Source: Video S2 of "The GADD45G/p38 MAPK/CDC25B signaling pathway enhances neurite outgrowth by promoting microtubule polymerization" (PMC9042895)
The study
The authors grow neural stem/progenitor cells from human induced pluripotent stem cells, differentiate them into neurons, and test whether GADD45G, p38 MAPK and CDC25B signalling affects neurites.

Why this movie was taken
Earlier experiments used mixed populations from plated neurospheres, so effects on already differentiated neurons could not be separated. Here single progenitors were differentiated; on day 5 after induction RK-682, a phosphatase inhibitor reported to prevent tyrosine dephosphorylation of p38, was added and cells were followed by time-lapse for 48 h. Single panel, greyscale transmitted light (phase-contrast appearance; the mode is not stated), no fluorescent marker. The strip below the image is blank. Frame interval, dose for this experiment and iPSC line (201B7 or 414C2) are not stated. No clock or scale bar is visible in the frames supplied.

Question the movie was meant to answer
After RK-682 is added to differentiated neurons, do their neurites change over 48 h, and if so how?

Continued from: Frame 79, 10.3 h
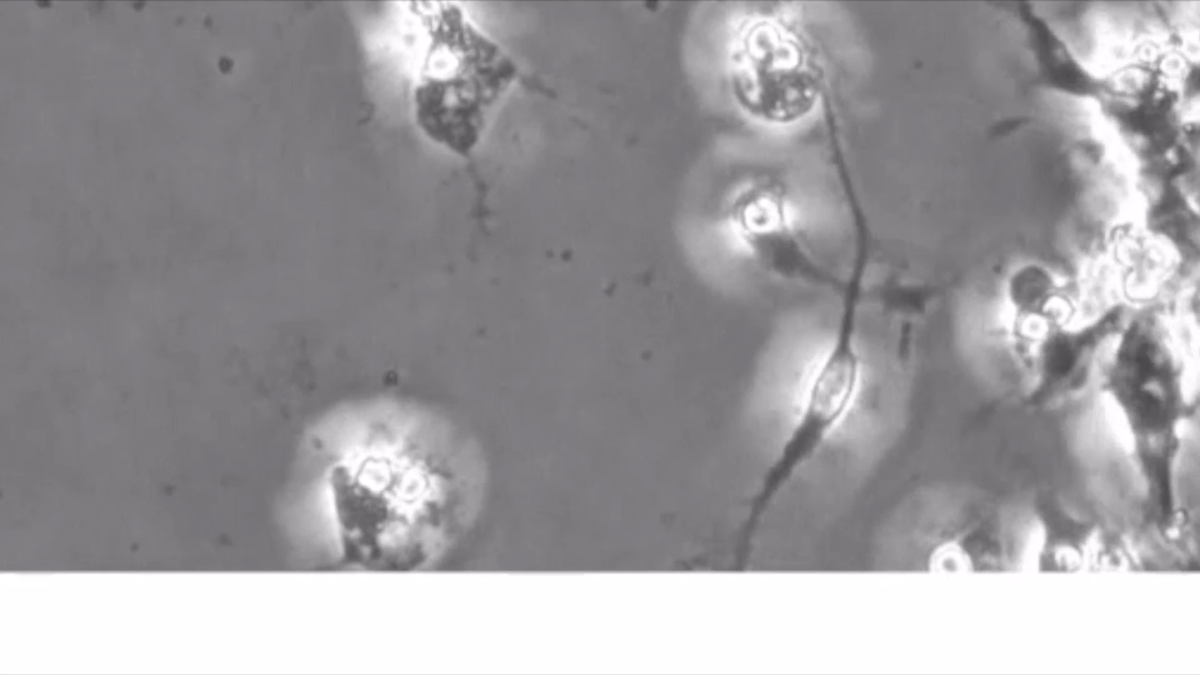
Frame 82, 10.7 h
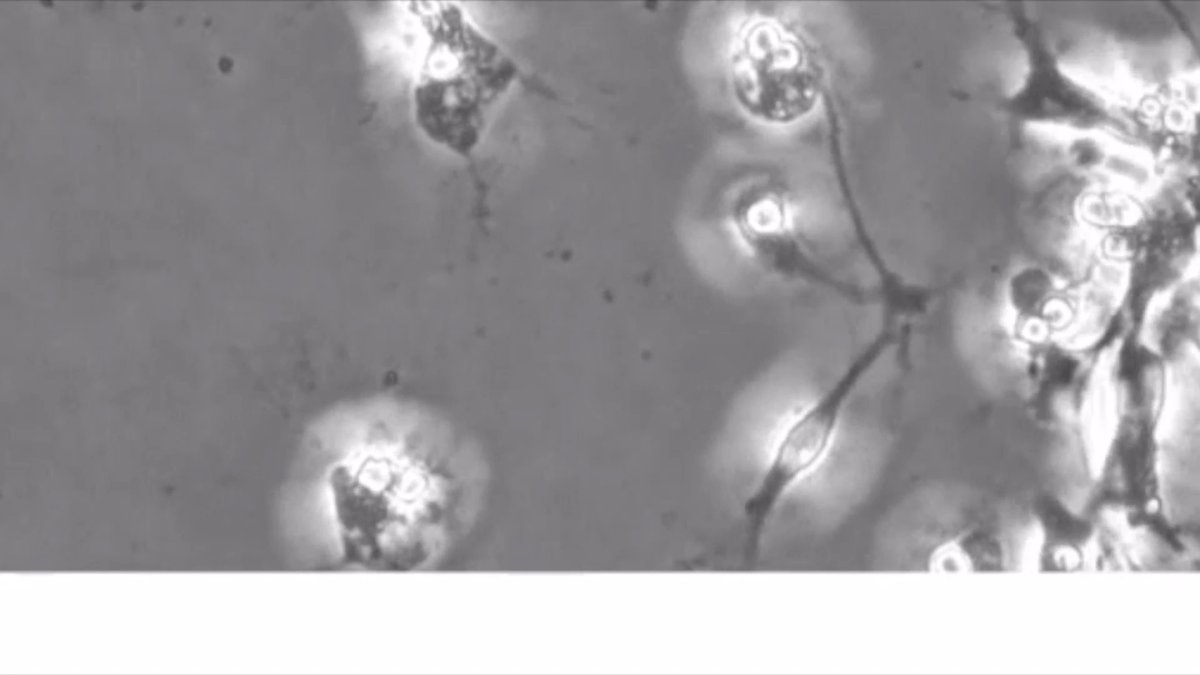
The neurite linking the spindle-shaped and granular cells is caught again at the curved cell's ragged tip, so the release I described was temporary. By 10.7 h it bends sharply there instead of passing as a smooth line, while the spindle-shaped cell's soma has moved away along its trailing process. A sideways pull at a fixed tip, balanced by tension from both neighbours, would produce this bend. The contact therefore looks like a reversible adhesion. The change falls between two images about 24 min apart, so its speed cannot be judged. Pale material separates the two arms at the bend, leaving continuity uncertain again.

The curved cell continues to deteriorate. The refractile body is now a compact bright sphere in a shrunken soma, its process is faint, and its downward branch remains separated from the tip. Healthy neighbours can thus still adhere to a process whose own cell is probably dying.

In the cluster, the upper cell broadens into a triangular, branched shape, and the forked process is replaced by rearranged, elongated cells. Remodelling stays mixed, with no distinct RK-682 response.

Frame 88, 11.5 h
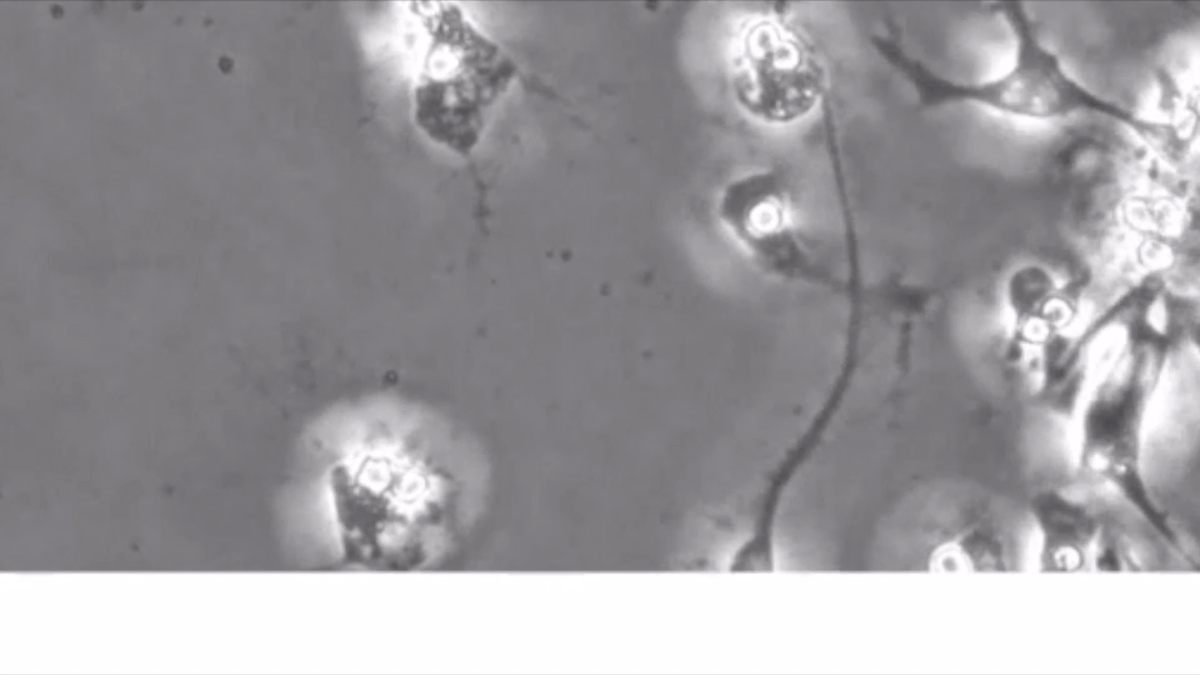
The spindle-shaped cell's neurite slips off the curved cell's ragged tip again, supporting a reversible adhesion. By 11.1 h its sharp bend has become a smooth arc crossing nearer the curved cell's soma, and the join doubted at 10.7 h is an unbroken line, again favouring one continuous neurite. The spindle-shaped cell's soma then slides farther away, reaching the field edge by 11.5 h. The neurite segment between crossing and soma roughly doubles, yet stays robust. The soma probably travels within an existing process, turning trailing into leading segment, though some stretching is possible.

The curved cell's soma settles into a dark cap around the refractile sphere, while its ragged tip and detached downward branch stop changing and its process remains faint. The cap might mean returning cytoplasm, but together with the frozen processes it fits a dead or dying cell left adhering to the substrate.

The upper cluster cell extends a thick, fork-ended process into open space, and by 11.5 h its soma lies clear of the mass. Lower cells also elongate and part, opening gaps. This outgrowth and dispersal argue against general neurite collapse, but RK-682's contribution remains unknown without the control.

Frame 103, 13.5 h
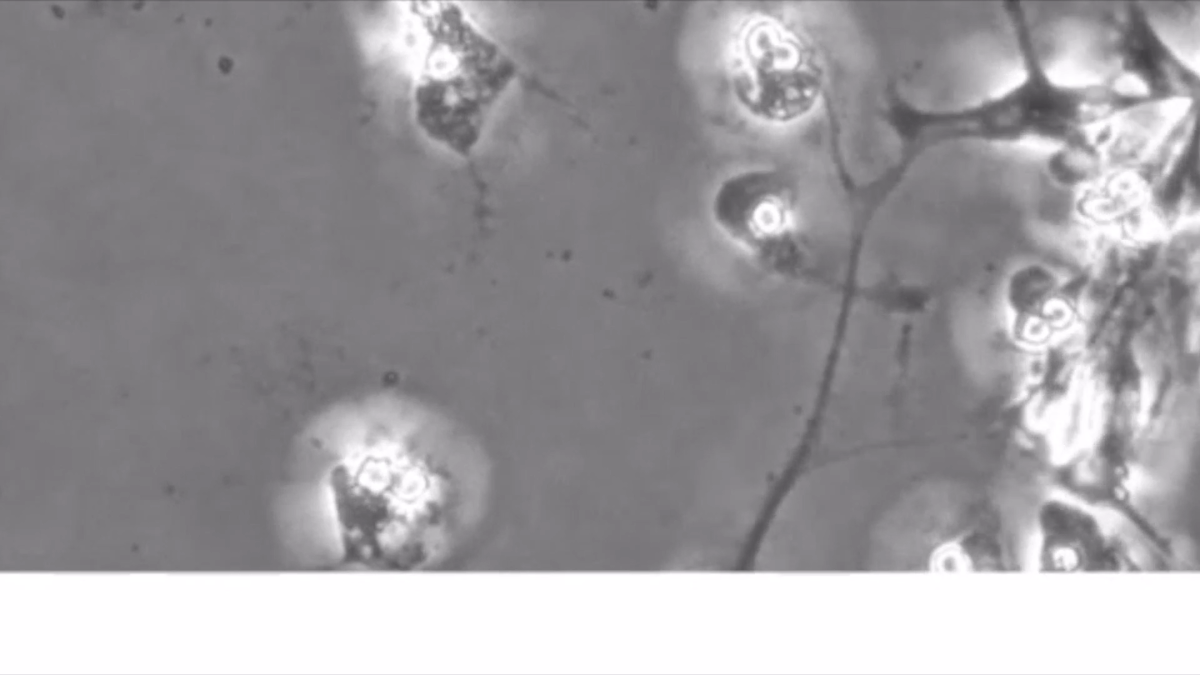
The cluster cell that moved into open space now makes a lateral contact with the neurite between the spindle-shaped and granular cells. Its leading process first shortens into a hook, then extends again from 12.4 h and turns toward the neurite. By 13.2 h its tip has captured the neurite and the line is bent sharply toward it, so the adhesion carries tension. By 13.5 h the vertex has moved back, drawing out a tapered bridge and making a Y. The arm to the granular cell is now the thinnest, perhaps because it was stretched or lost cytoplasm. This arrangement also leaves continuity of the original neurite uncertain.

The spindle-shaped cell's soma leaves the field, returns by 12.8 h and leaves again, so its shuttling continues. An intermittent fine strand also links its neurite to the lower cluster, clearest at 13.5 h. The curved cell's tip stays put although its process fades. Contact-making persists two hours on, without general neurite loss; RK-682's role remains unresolved.

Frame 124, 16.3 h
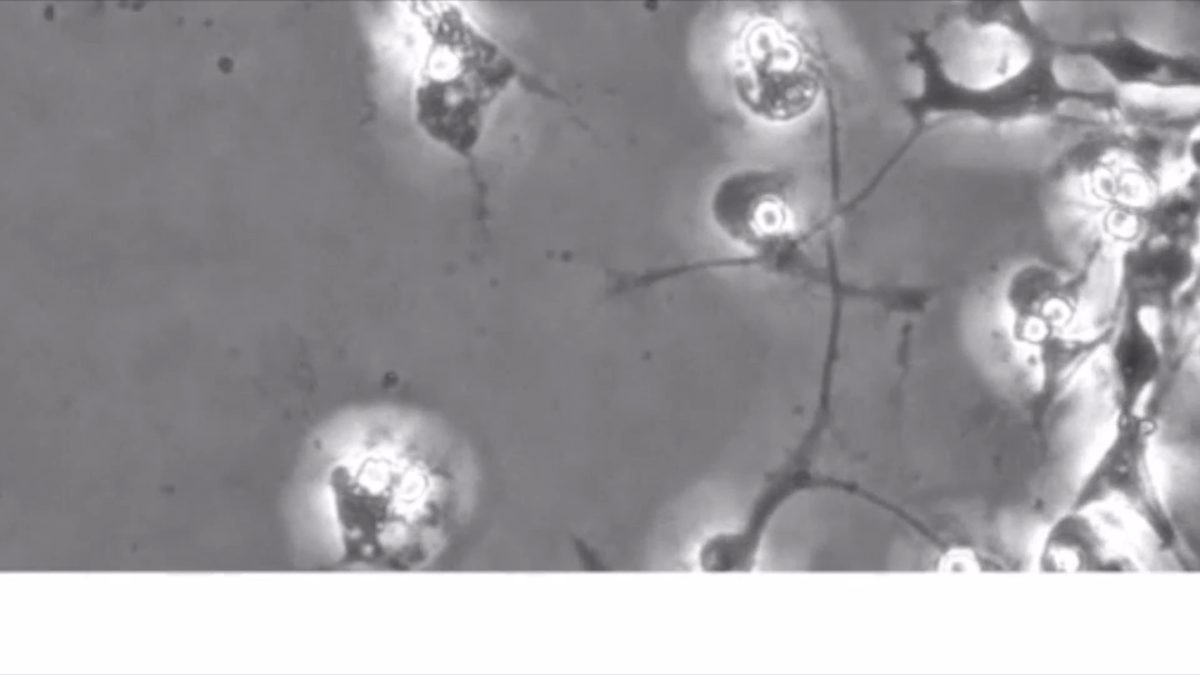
The cluster cell's contact with the neurite between the spindle-shaped and granular cells turns from a pulling junction into a crossing. The Y persists to 15.3 h while its vertex shifts down toward the curved cell. By 15.5 h the cluster-side process reaches the curved cell's base, and by 15.9 h the arm to the granular cell appears to end just short of it. At 16.3 h that arm lines up again with the lower neurite as a straight line, so the adhesion probably let go, although two meeting ends remain possible.

A stub appears beyond the curved cell's base at 15.5 h, just as the cluster-side process arrives, and becomes a long, fork-tipped process by 16.3 h. The curved cell has been nearly motionless for hours, so a growth cone from the cluster cell passing its base is likelier than a new neurite from the curved cell itself.

The spindle-shaped cell's soma returns by 15.1 h. Its fine strand to the lower cluster is lost by about 14.5 h, then a new side branch thickens into a robust arc, probably by cytoplasmic filling. The curved cell's ragged tip still does not move, as expected of a remnant. Neurite-building clearly continues elsewhere, but RK-682's contribution remains untested here.

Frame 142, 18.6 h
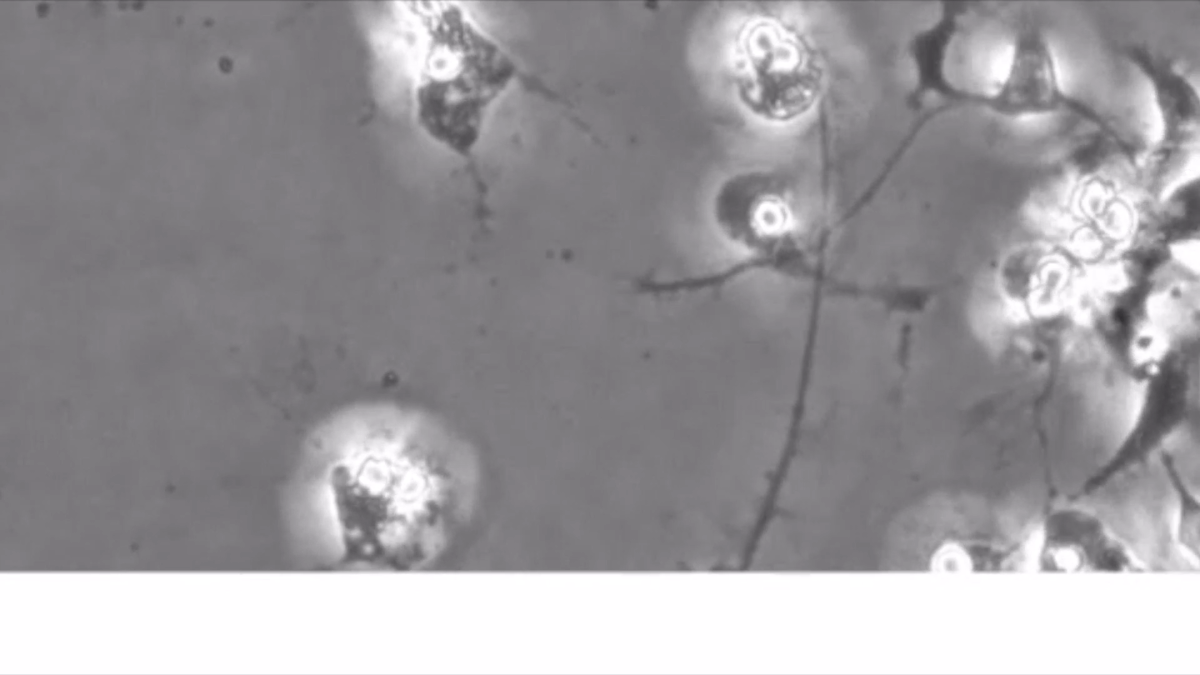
A neurite keeps exploring beyond the curved cell's base. From 16.3 h it lengthens by a little over half by 17.1 h, swings sideways, peaks near 18.2 h with a swelling along its shaft, then shortens by about 40%. It continues the line of the cluster-side process across that base, whereas the curved cell's soma and ragged tip stay unchanged, so a cluster neuron is its likelier owner. It would then pivot at the base because its shaft adheres there. Its behaviour fits a growth cone repeatedly making and losing weak adhesions, with cytoplasm refilling the shaft.

The spindle-shaped cell's soma elongates and leaves the field by 17.5 h. The base of its arcing side branch travels with it; the branch thins and is nearly lost from view by 17.9 h, leaving a straight neurite with short lateral spikes.

In the upper cluster, thick joined cells resolve into separate somata linked by thin processes. Lower down, a rounded cell sits among its neighbours while a slender strand beneath it becomes clear. Turnover continues without general neurite loss, but no RK-682 effect can be isolated.

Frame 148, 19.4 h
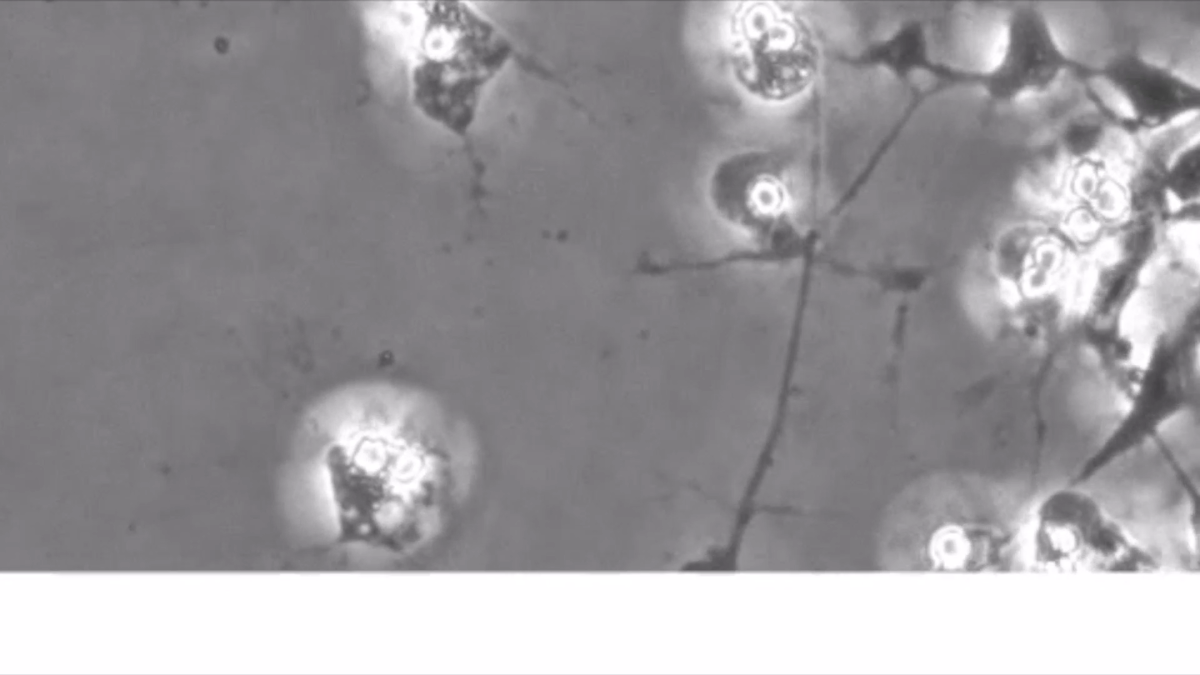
The neurite network is shifting its mechanical load and probably its cytoplasm from one route to another. The arm to the granular cell becomes thin and pale by 19.0 h, while the cluster-side process straightens and thickens by 19.4 h, meeting the spindle-shaped cell's neurite at an angled junction. My reading at 16.3 h that the cluster contact had become a simple crossing is weakened; adhesion there may have re-formed.

The spindle-shaped cell's neurite sprouts a long, fine side branch toward the lower cluster by 19.0 h. It appears shorter at 19.4 h, when a fainter one shows opposite, consistent with actin-driven probing. A dark, spiky structure at the field edge comes into view at 19.4 h because the view shifts, so it is no evidence that the soma has returned.

The exploratory process beyond the curved cell's base stops shortening; its fork becomes a compact tip and its shaft thins, while the curved cell's remnant stays unchanged. Upper cluster cells flatten into a linked chain, and the leading one extends a new process toward the granular cell. Outgrowth continues, without a distinct RK-682 effect.

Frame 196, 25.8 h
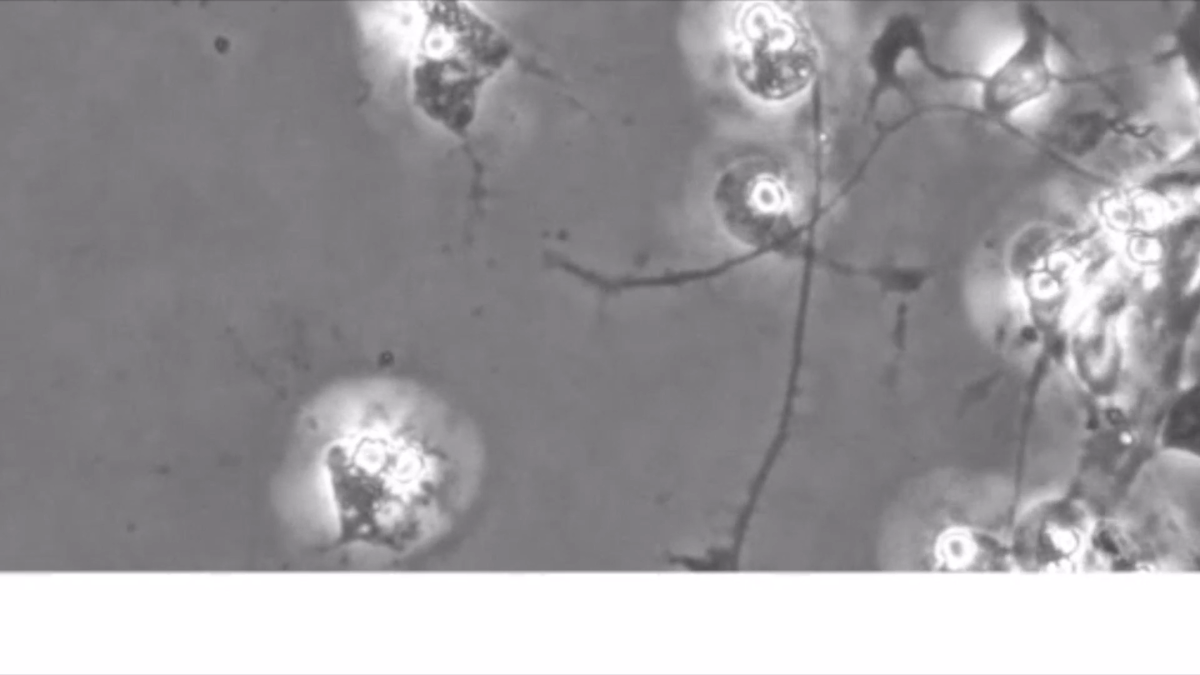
The process that explores beyond the curved cell withdraws almost fully, then regrows to about its earlier maximum. At 21.0 h it is hard to see. It is long again by 21.8 h, shortens by 23.4 h and again at 25.0 h, and then extends as a robust shaft with a forked or hooked tip, so losing it did not end its ability to grow. Repeated loss and regrowth, each within about half an hour to an hour, suggests a tip that seldom finds firm adhesion here.

By 25.8 h the shaft runs smoothly through the crossing into the cluster-side process, which arcs past the upper cells to the denser cluster. This strengthens the case for a long neurite from a cluster neuron that only passes the curved cell's remnant. At 23.4 h, however, the cluster-side process ends visibly short of the crossing while the outer part shortens but survives; they are joined again by 23.8 h. A very thin link may have persisted, so ownership is not settled.

The arm to the granular cell darkens from about 23.4 h, consistent with refilling, while the lower neurite loses its fine side branches. Upper somata separate. Long neurites persist here, but this movie alone cannot assign the regrowth to RK-682.

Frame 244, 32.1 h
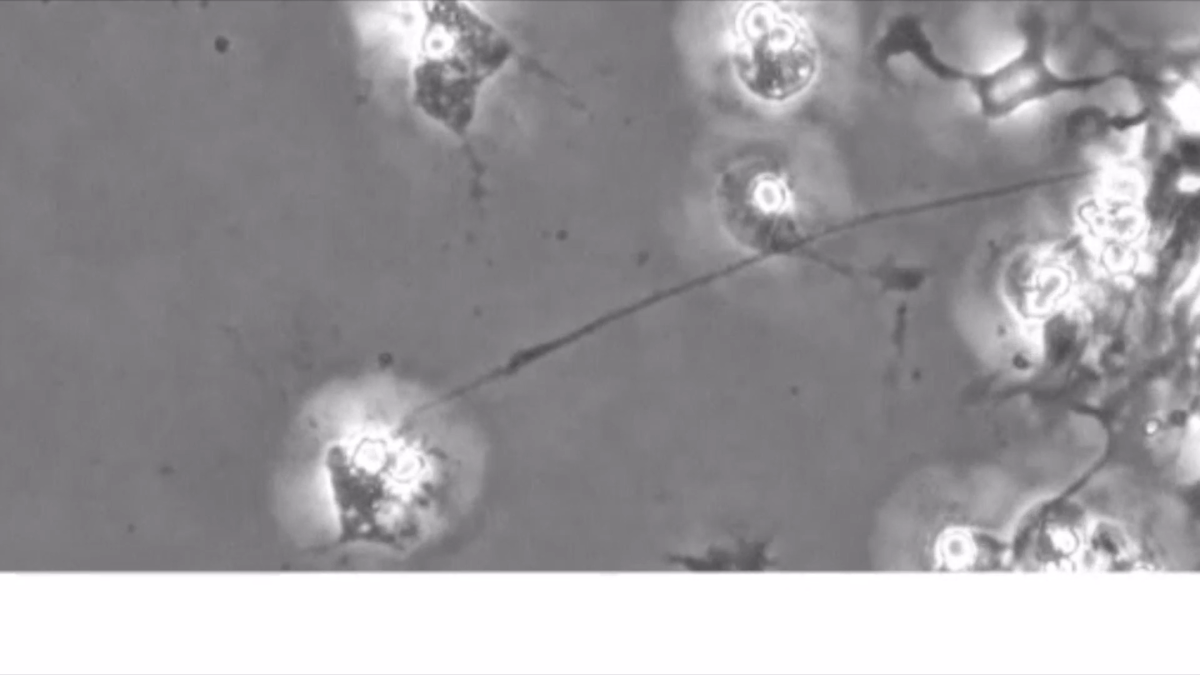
The network is pared down to one long neurite from the cluster. The spindle-shaped cell's neurite lets go in stages: its far end thickens beside the upper granular cell at 27.0–27.4 h, and that arm is gone by 27.8 h while its lower part is still held at the crossing, with a dark swelling farther down. By 28.2 h it has detached there too, and a spiky remnant withdraws to the field edge by 30.5 h. This order suggests the far adhesion failed first, then the crossing. The swelling may be retracted cytoplasm or the soma.

The process past the curved cell survives this loss, supporting its origin in a cluster neuron. It reaches near the lower granular cell by 26.6 h, loses about half that reach by 27.4 h, regrows within one image interval, and then repeatedly enters and leaves that cell's halo, where contact cannot be confirmed. Its cluster-side arch straightens by 30.5 h as a side link to an upper cell disappears, consistent with tension on a freed shaft. The curved cell's remnant does not move. Long-distance outgrowth beside complete local withdrawal still isolates no RK-682 effect.

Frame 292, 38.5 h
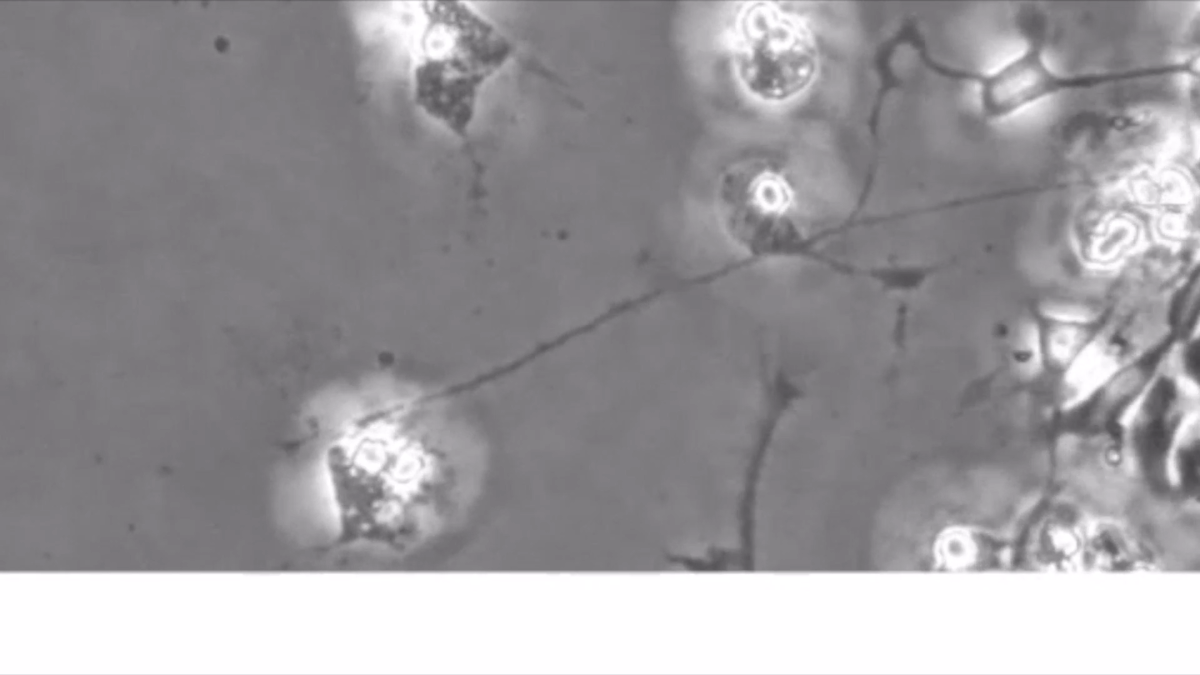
The network is rebuilding after its loss. The long cluster-derived neurite passes the lower granular cell in repeated excursions: a fine extension emerges on that cell's far side by 33.3 h, reaches farther at 33.7 h, is back on the near side by 34.5 h, probably re-emerges at 35.7 h and does so clearly by 37.3 h. The granular cell is thus a site the tip grows past or over, not an endpoint. A shaft swelling moves outward between 32.1 and 33.7 h as the tip advances, consistent with cytoplasm delivered to the front. Growth-cone-like waves in rat hippocampal neurites travel at 2–3 µm/min [PMC5741660], too fast to follow with images about 24 min apart, so calling this one is a guess.

Where the spindle-shaped cell's remnant withdrew, a splayed tip enters the field at 33.7 h, lengthens to 35.7 h, draws back, then grows past that reach by 38.5 h. It may be regrowth by that cell or a neighbour's neurite.

The outermost upper cell reaches the upper granular cell by 34.1 h, holds to 35.3 h, withdraws, then sends a fine strand downward that meets the long neurite by 38.5 h as a beaded process. Lower cluster cells spread and part. Outgrowth remains vigorous at 38.5 h, but RK-682's part in it still needs the DMSO comparison.

